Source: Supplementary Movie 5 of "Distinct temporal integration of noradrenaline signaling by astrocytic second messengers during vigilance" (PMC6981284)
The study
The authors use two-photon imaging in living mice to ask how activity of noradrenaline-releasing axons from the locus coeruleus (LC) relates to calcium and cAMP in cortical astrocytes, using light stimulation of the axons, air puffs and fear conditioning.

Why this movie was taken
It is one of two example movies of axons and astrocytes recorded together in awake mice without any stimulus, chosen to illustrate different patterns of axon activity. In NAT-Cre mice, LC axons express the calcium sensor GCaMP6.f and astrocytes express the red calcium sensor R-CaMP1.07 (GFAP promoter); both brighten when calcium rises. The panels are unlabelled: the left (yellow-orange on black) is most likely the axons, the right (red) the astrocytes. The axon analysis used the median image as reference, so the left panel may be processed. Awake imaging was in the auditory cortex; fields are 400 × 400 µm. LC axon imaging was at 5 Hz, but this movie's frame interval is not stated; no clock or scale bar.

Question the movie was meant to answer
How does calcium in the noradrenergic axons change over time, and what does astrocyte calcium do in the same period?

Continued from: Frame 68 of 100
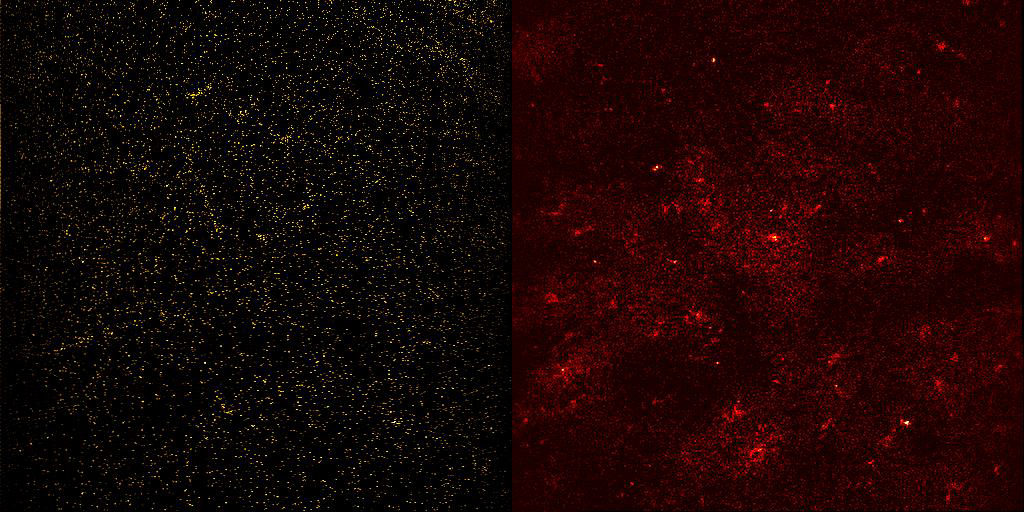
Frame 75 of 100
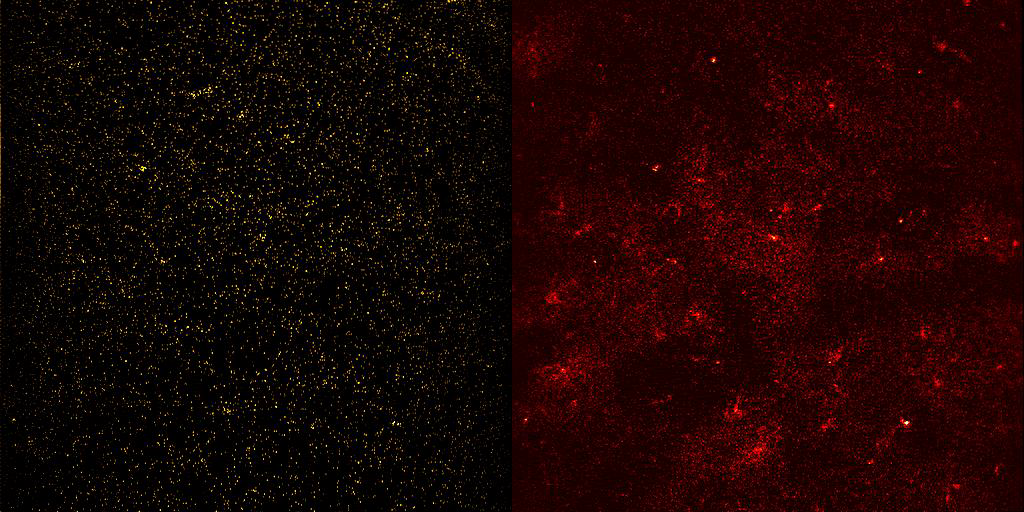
The LC axons have returned to rest after their second volley, while the astrocytes' delayed local response reaches its height. The oblique central axon leaves only doubtful beads for a frame or two and the lower-left axon also sinks into the noise, so calcium has probably been cleared and noradrenaline release has fallen. The short curved structure in the upper field flickers in place as before. A compact spot in the upper left of the axon channel and a lower-central patch both overlap persistent astrocyte-channel spots, so autofluorescence or bleed-through is at least as likely there as active varicosities.

In the astrocytes, raised R-CaMP spreads to patches covering about 2–3% of the field. The areas left of the central cell climb to 30–40% above baseline, a new patch in the upper left rises by about a third, and weaker rises appear in the upper and lower centre. Several sites differ from those after the first volley, for example the lower-right patch, which stays near baseline now. The recurrence after both volleys points to noradrenaline as the probable trigger, with local readiness deciding which processes respond. The larger somata stay close to baseline, so calcium again does not spread through whole cells.

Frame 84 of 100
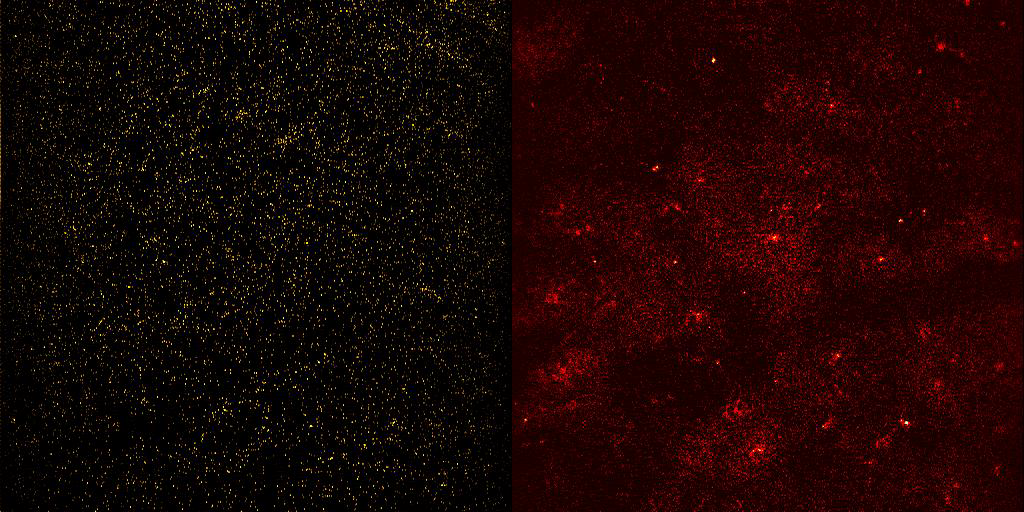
The LC axons remain at rest, so noradrenaline release is probably still low between volleys, and the astrocytes' second local response dies away. The oblique central, lower-left and right-hand axons that carried both volleys do not light up together again. A faint beaded line near the centre, about where the oblique axon lies, shows one frame before the current one and is then lost, too briefly to count as renewed firing. The short curved structure in the upper field and grainy patches beside it come and go within flicker.

In the astrocytes, the area of raised R-CaMP shrinks steadily. The patches left of the central cell fall from 30–40% to about 15–20% above baseline and the upper-left one to about 12%, while small areas in the upper and lower centre decline more slowly. Such slow recovery is expected when store release stops and pumps refill the stores. Each of the two volleys has now been followed by a patchy rise lasting roughly ten to twenty frames, so a brief burst seems enough to drive local astrocyte calcium but not a field-wide surge. A causal link is still an inference, because arousal could raise axon firing and local synaptic activity together.

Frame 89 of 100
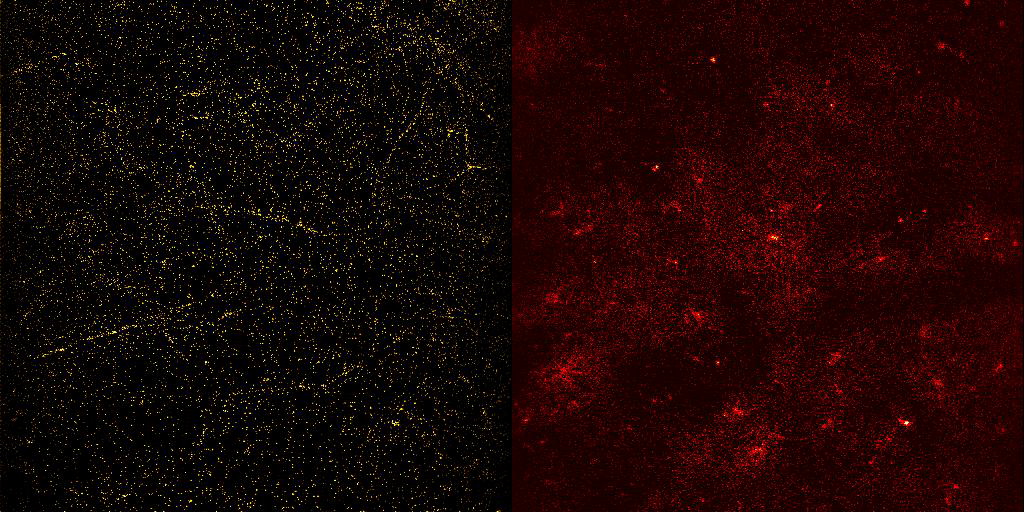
The LC axons have just begun a third shared volley: calcium stays near rest until one frame ago, then rises in several separate axons at once. The long lower-left axon, the central neighbour with its beaded link, a right-hand axon, the upper-left one and a lower-central stretch return, but the steep oblique axon they border does not yet. Recruiting much of the same set again supports a recurring common LC drive, probably linked to spontaneous changes in arousal, though the movie does not measure behaviour. The link and neighbour lighting up while the oblique axon is silent is further evidence that they are a separate axon crossing it. The signal is still patchy, as expected if calcium entry has only just begun. Slight brain movement is possible, since one astrocyte spot smears, but most spots hold position.

The astrocytes show no new calcium rise. The local patches that followed the second volley have fallen back close to baseline, and some haze is slightly dimmer, so this volley arrives on a nearly recovered field. Even a prompt receptor-driven response would not be expected yet.

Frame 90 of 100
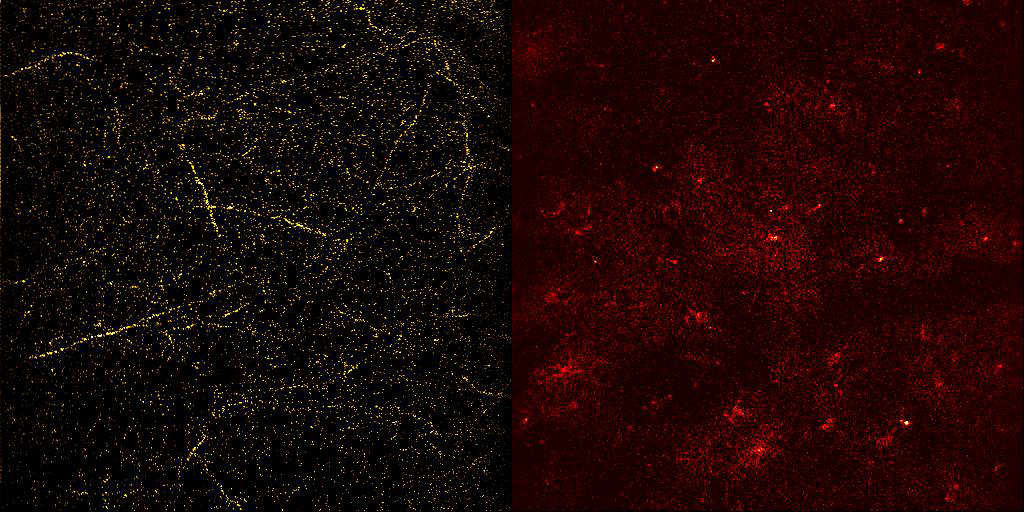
The third LC volley builds sharply: within one frame, calcium climbs in axons already active and becomes visible across much more of the arbor. The lower-left axon is now nearly continuous, a curved upper-left axon emerges clearly, and the right-hand axon can be followed up toward the top edge. Recruitment of about nine-tenths of the traceable arbor, as in the second volley, suggests strong shared LC spiking, with noradrenaline probably being released again at many varicosities. Horizontally smeared noise suggests slight movement, which may add to the sudden change.

The steep oblique axon near the centre lights up only now, one frame after its neighbour and their link. That staggered onset, and a few link beads extending past their meeting point, favour crossing axons over branches of one neuron. In the second volley, too, the oblique axon was further from its peak at onset than most others, so its calcium seems to build as well as decay slowly.

The astrocytes show no shared calcium rise; their haze is unchanged or slightly dimmer, which is uninformative this early.

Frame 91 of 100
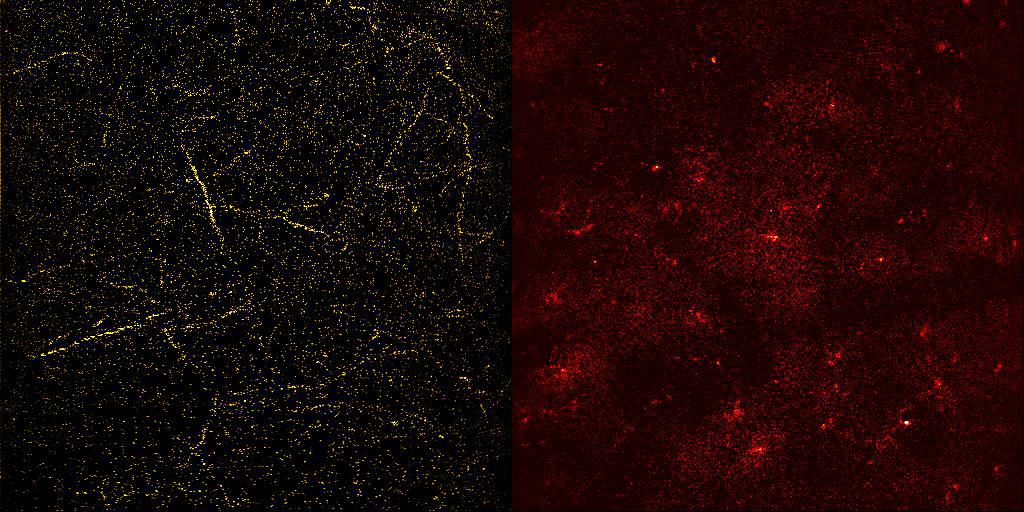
The third LC volley is at or near its peak: calcium stays high in the core axons but no longer rises everywhere. The oblique central axon becomes brighter and more continuous, while the lower-left axon holds. A beaded stretch in the lower centre and fine stretches beside the oblique axon are easier to trace, but the curved upper-left axon and the oblique axon's neighbour weaken slightly. Axons probably differ in spiking and clearance, although the smeared noise has eased, so brain settling could also bring some into focus and lose others.

The link shows no clear beads beyond the oblique axon in this frame. Its far side is thin and often lost in noise, so this hardly weakens the case for crossing, which rests on the two axons switching on and off at different times.

Some astrocyte territories, including the lower-left one, look slightly stronger and a curved process sharpens. This is within flicker and fits refocusing, so it is not yet a calcium response.

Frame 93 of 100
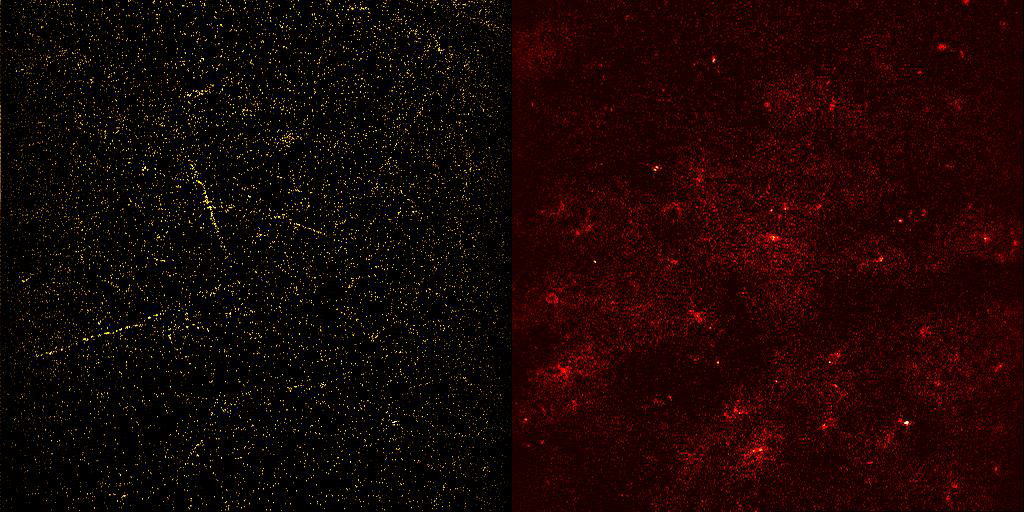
The third LC volley is now subsiding fast, as spiking has probably slowed and pumps and exchangers are clearing calcium across the arbor. The decline is stepwise: one frame ago the right-hand and lower-centre axons were weaker but traceable, while the oblique central and lower-left axons held. By the current frame the right-hand axons are lost in the noise, the lower-left axon is a thinner row of beads and the oblique one is shorter and dimmer. Smeared noise one frame ago suggests brief movement, which may sharpen some losses but not easily such broad fading.

Like the second volley, this one recruits widely, then fades within a few frames. The oblique and lower-left axons again outlast most others, strengthening the case for a stable difference in firing, clearance or sensor level.

The astrocytes show no shared calcium rise. The curved process that sharpened at the last note fades again, and the lower-left territory stays within flicker, supporting refocusing over a response. A delayed response remains possible.

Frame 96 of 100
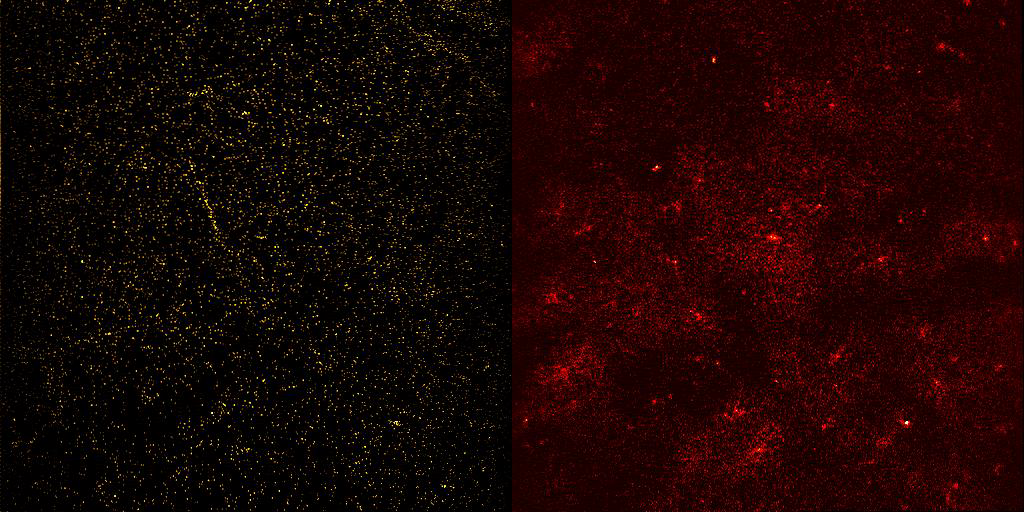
The third LC volley is in its last stage, as calcium is probably being pumped out of the few axons still holding it and noradrenaline release falls, while astrocyte calcium starts to rise locally once more. The axon order repeats earlier volleys. The oblique axon's neighbour fades to a faint row of beads, then is lost; the lower-left axon shortens and is barely a trace by the current frame; the oblique axon stays traceable throughout, though now thinner and dimmer, at about half its peak. Seeing it outlast the others a third time favours a lasting property of that axon, such as longer firing or slower clearance. A grainy patch near the upper-right corner overlaps a bright astrocyte spot, so bleed-through or autofluorescence is as likely there as axon activity.

In the astrocytes, R-CaMP climbs about 15–20% above baseline in small patches in the upper left, just right of and above the central cell, in the right-hand territory and in the lower centre. The onset, about six frames after the axons switched on, repeats the delay seen after the second volley. The upper-left site also rose then, whereas the patches left of the central cell, strongest earlier, are not yet involved.

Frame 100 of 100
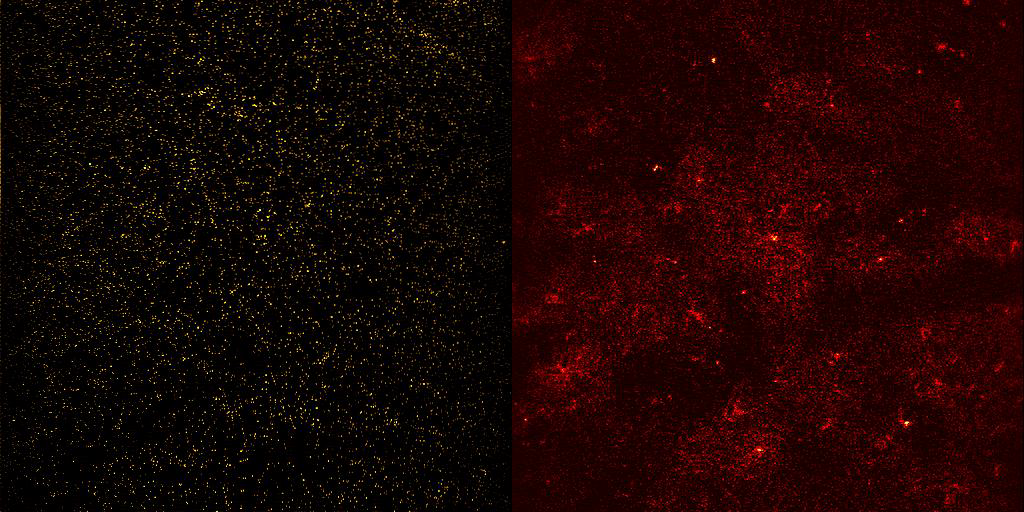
The third LC volley ends here, as calcium is probably cleared to near resting levels even in the axon that held it longest, but the astrocyte response is still growing when the recording stops. The oblique central axon shortens, thins to a few beads one frame ago, and cannot be traced in the current frame; the lower-left axon does not return.

The astrocytes show their widest local calcium rise of the movie. R-CaMP reaches 25–40% above baseline in patches in the upper left, upper centre, just right of and above the central cell and in the right-hand territory, together about 3–4% of the field, while the somata barely change. Each of three volleys has thus been followed, after about six to ten frames, by patchy rises in fine processes. Probably brief release lifts calcium only in the most responsive compartments. In a companion recording of this same field, repeated axon peaks over about thirty frames were followed by a rise across about two-thirds of it, somata included, so these astrocytes can respond strongly and seem to integrate LC activity over time. In hippocampal astrocytes, likewise, calcium begins in distal processes and reaches the soma only under some conditions [PMC11089000].

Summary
Locus coeruleus axons spread through the cortex and, when they spike, calcium enters their varicosities and drives noradrenaline release. In other work, noradrenaline acting on α1-adrenergic receptors triggers calcium release from astrocyte stores. Times are frame numbers, because the frame interval is unknown.

The axons were near rest at frame 1, then fired three shared volleys. The first began at frames 22–23, stayed high to about frame 28 and faded by about frame 38. The second began at frame 61, peaked at 62 and was nearly over by 68. The third began at frame 89, peaked at 90–91 and was gone by 100. Each recruited about nine-tenths of the traceable arbor; the second and third peaked slightly higher but were briefer. Many of the same axons were recruited repeatedly, suggesting a common LC drive.

The astrocytes showed no field-wide surge, but each volley was followed by delayed, local calcium rises in patches of haze, probably fine processes. R-CaMP rose 15–45% in patches mostly 10–25 µm across, together about 2–4% of the field, at frames 32–49, 67–84 and 95–100. The somata hardly changed. Brief noradrenaline release probably engages only the most responsive compartments.

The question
Axon calcium rises in three brief volleys shared by many axons, separated by quiet periods. Onset and build-up show at frames 23, 61–63 and 89–91, and decline at frames 29–37, 65–68 and 93–100. Astrocyte calcium stays flat during the rise of each volley, then increases in scattered patches about six to ten frames after onset: compare averages of frames 12–22, 36–45, 54–60, 69–78 and 97–100. Single frames hide these patches in noise.

The movie answers the descriptive question for both cell types, except that the response to the third volley is cut off while still growing. It cannot prove that noradrenaline causes the rises, because transmitter and behaviour were not measured and no receptor was blocked. In the companion recording of the same field (Supplementary Movie 4), axons stay active with repeated peaks for about thirty frames and astrocyte calcium then rises over about two-thirds of the field, somata included. These astrocytes can therefore respond strongly, and the duration or repetition of axon activity probably decides between a local and a field-wide response.

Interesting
The same few patches do not always respond: only about a third of the area raised after the first volley rises again after the second, and new sites join after the third (frames 36–45, 69–78, 97–100). Astrocyte processes may differ in receptor density, closeness to varicosities or store filling, and may need time to recover. I am fairly sure of the pattern, not the cause. Repeated identical LC stimulation with an α1 blocker and a noradrenaline sensor would separate these.

The oblique central axon builds and clears calcium more slowly than most others. It is slower to decay, relative to its own peak, in all three volleys (frames 31–37, 65–68, 96) and lags at onset at frame 89 and, less clearly, at 61. This could mean longer firing, slower clearance or stronger buffering by the sensor. Confidence in the pattern is moderate to high. Single-axon stimulation with matched spike counts, plus a reference fluorophore, would separate these.

One axon can act apart from the volley. The oblique axon's neighbour, with its link, falls silent by frame 30, brightens again at frames 33–37 while the oblique axon fades, and leads it at frame 89. They are therefore probably crossing axons of different neurons, with some independent firing on top of the shared drive; in other work, noradrenergic axons also combine a global signal with such heterogeneity [PMC10238096]. Confidence is moderate, because the reactivation is faint. Sparse labelling to trace the axons, with faster imaging over many volleys, would test it.

